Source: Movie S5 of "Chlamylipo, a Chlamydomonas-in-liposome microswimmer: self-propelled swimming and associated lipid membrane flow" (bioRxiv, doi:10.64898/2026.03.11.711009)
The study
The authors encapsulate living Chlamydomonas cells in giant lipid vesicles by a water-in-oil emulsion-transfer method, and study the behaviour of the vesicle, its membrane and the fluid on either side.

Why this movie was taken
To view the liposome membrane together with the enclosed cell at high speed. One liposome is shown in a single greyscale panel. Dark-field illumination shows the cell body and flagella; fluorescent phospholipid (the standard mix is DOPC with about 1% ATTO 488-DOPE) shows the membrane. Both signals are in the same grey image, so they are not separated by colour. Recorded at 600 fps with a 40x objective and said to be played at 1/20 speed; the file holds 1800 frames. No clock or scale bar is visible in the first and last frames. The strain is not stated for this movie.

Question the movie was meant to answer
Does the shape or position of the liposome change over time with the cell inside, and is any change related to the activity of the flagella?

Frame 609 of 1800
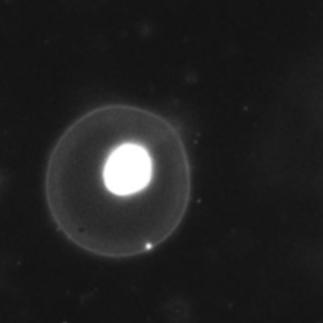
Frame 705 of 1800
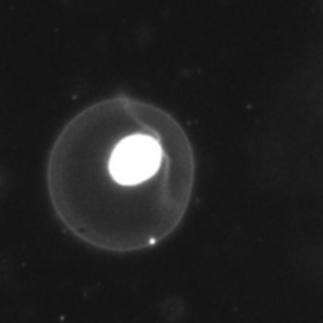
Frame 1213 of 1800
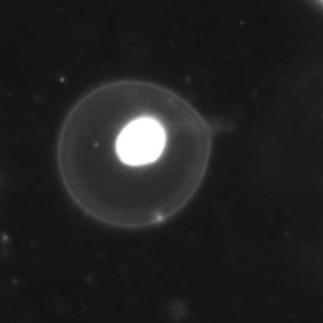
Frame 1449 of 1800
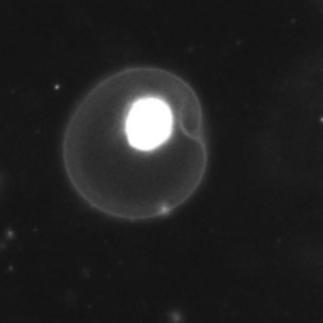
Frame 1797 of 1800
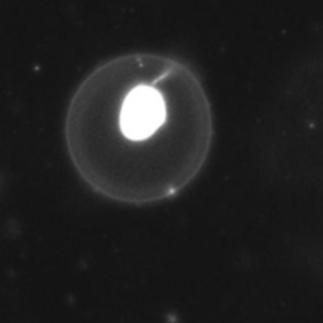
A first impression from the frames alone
Each extended flagellum apparently pulls out and releases a narrow membrane sleeve within one beat, leaving no tether. Seen: at 1027 and 1213 a flagellum-like line or blur continues several µm beyond a nearly round outline, and at 873 and 1489 a straight line meets the apex of a membrane cone. Later frames are round and unchanged in size, with no lasting tube. Inference: a sleeve 5 µm long and about 0.25 µm wide needs about 4 µm² of membrane, only about 0.2% of a 25 µm sphere, so even a nearly tense vesicle could supply it from thermal undulations. This suggests why the vesicle looks round between strokes yet yields so deeply. Forming and retracting a tube at about 50 Hz is a fast cyclic test of membrane mechanics and could let flagella row on outside fluid. The sleeve itself is not resolved.

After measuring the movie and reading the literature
Beating flagella briefly poke spikes out of vesicle
In one movie of an alga sealed in a fat bubble, 12 hand-picked beats out of about 155 show a flagellum reaching about 5 µm past the bubble's outline and leaving no visible trail, in 10 of 12 within 15 thousandths of a second; a thin membrane sleeve around it is likely but not shown.

A Chlamydomonas cell beats inside one vesicle about 25 µm across. The first reader proposed that each flagellum pulls out a narrow membrane sleeve and releases it within one beat. The tests that would settle this, lipid-only imaging, a leak dye and a change of tension, cannot be run on these files.

What is seen: signals oscillate every 11.5-11.6 file frames, about 52 Hz at 600 fps, matching the paper's 20 ms cycles. In 12 hand-picked beats of about 155, a line continuous with a flagellum extends 4.4-7.0 µm past the fitted circle. Three (1108, 1573, 1585) are sharp and narrow. Other strokes give cones (874, 1489) or a rounded finger (1024), and 1591 is only a broad corner. So not every beat shows a sleeve-like shape.

At the same angle, brightness returns to the control level within 5-15 ms in 10 of 12; in 886 and 1096 it stays somewhat raised before the next stroke. Radius varies by 1%, and interior brightness does not fall over 3 s. A very thin tether could be missed.

What is inferred: that membrane covers the outside part. Both signals share one channel. Light integrated across the line was higher outside in 12 of 12 picked frames, median 1.49 times, and wider. But 11 of these had already shown ratios above one in a check, so this is a description, not a test. In the automatic set only 15 of 53 exceeded one. Many failures were specks or cones, but the short spikes 1192, 1204 and 1564 were real and gave 0.65, 0.25 and 0.44; their tips end near the sampling band. Only one of three internal controls worked. I therefore put a membrane-covered spike at about 0.6, an out-of-plane cone at 0.25, piercing at 0.1 and debris at 0.05.

The reader's 0.25 µm width is not supported: a looser tube near 1 µm fits as well. Dented outlines and cones suggest a slack vesicle, not a nearly tense one. The membrane supply and any rowing role are untested.

The paper already reports protrusions that form in the effective stroke and vanish, shows such spikes in Fig. 3a, plots them in Fig. 3b and credits them with propulsion. The nearest independent paper opened, PMC9407364, has lasting tubes wrapping E. coli flagella. What is left is the shape range, spike length and tether check in one vesicle. None of five other movies opened could test it; the immotile mutant even shows a static line crossing its outline.

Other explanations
1. Broad cone out of the focal plane, seen in projection with only the flagellum visible. For: many spikes are blurred (1051, 1213) and the cell rotates. Against: 1108, 1573 and 1585 (3 of 12) are sharp and narrow. About 0.25 overall, lower for those three.
2. Bare flagellum piercing the bilayer. For: no sleeve is resolved; short spikes 1192, 1204 and 1564 are not brighter outside. Against: radius and interior brightness stable over about 155 beats, though interior brightness includes out-of-focus membrane light and is a weak leak test. About 0.1.
3. Debris or a pre-existing external tether. Specks contaminated the automatic set; the 12 picked spikes are continuous with a flagellum and come and go with the beat. About 0.05.

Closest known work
Nearest for this event: PMC13333194 (opened, passages), the journal version of the source, with the same protrusion cycle; no sleeve analysis found there. Nearest independent paper: PMC9407364 (opened, passages), E. coli in deflated giant vesicles extrude membrane tubes that wrap cells and flagella bundles and propel the vesicle. Same: membrane tube around a flagellum pushed from inside. Differs: tubes start in about 1 s and persist; here spikes come and go within a 19 ms beat. PMC12084157 (abstract only, not opened): microtubule networks deform vesicles. Left as new: the description of cone, finger and narrow-spike shapes, the spike length, and the check for leftover tethers, in one vesicle.

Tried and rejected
Threshold outline: extensions above 1 µm in 99% of frames because nearby debris was included; its counts and maxima not used. First narrow-spike filter: no frames, crashed. Relaxed filter: 53 frames, median ratio 0.64, 15 above 1, many specks, cones or short spikes. I then picked 12 longer spikes by eye, mostly already known to have ratios above 1, so 12 of 12 is descriptive and not a test. Internal-flagellum controls: 2 of 3 missed the flagellum or were swamped by glare. The first trace of frame 1564 followed the wrong angle.

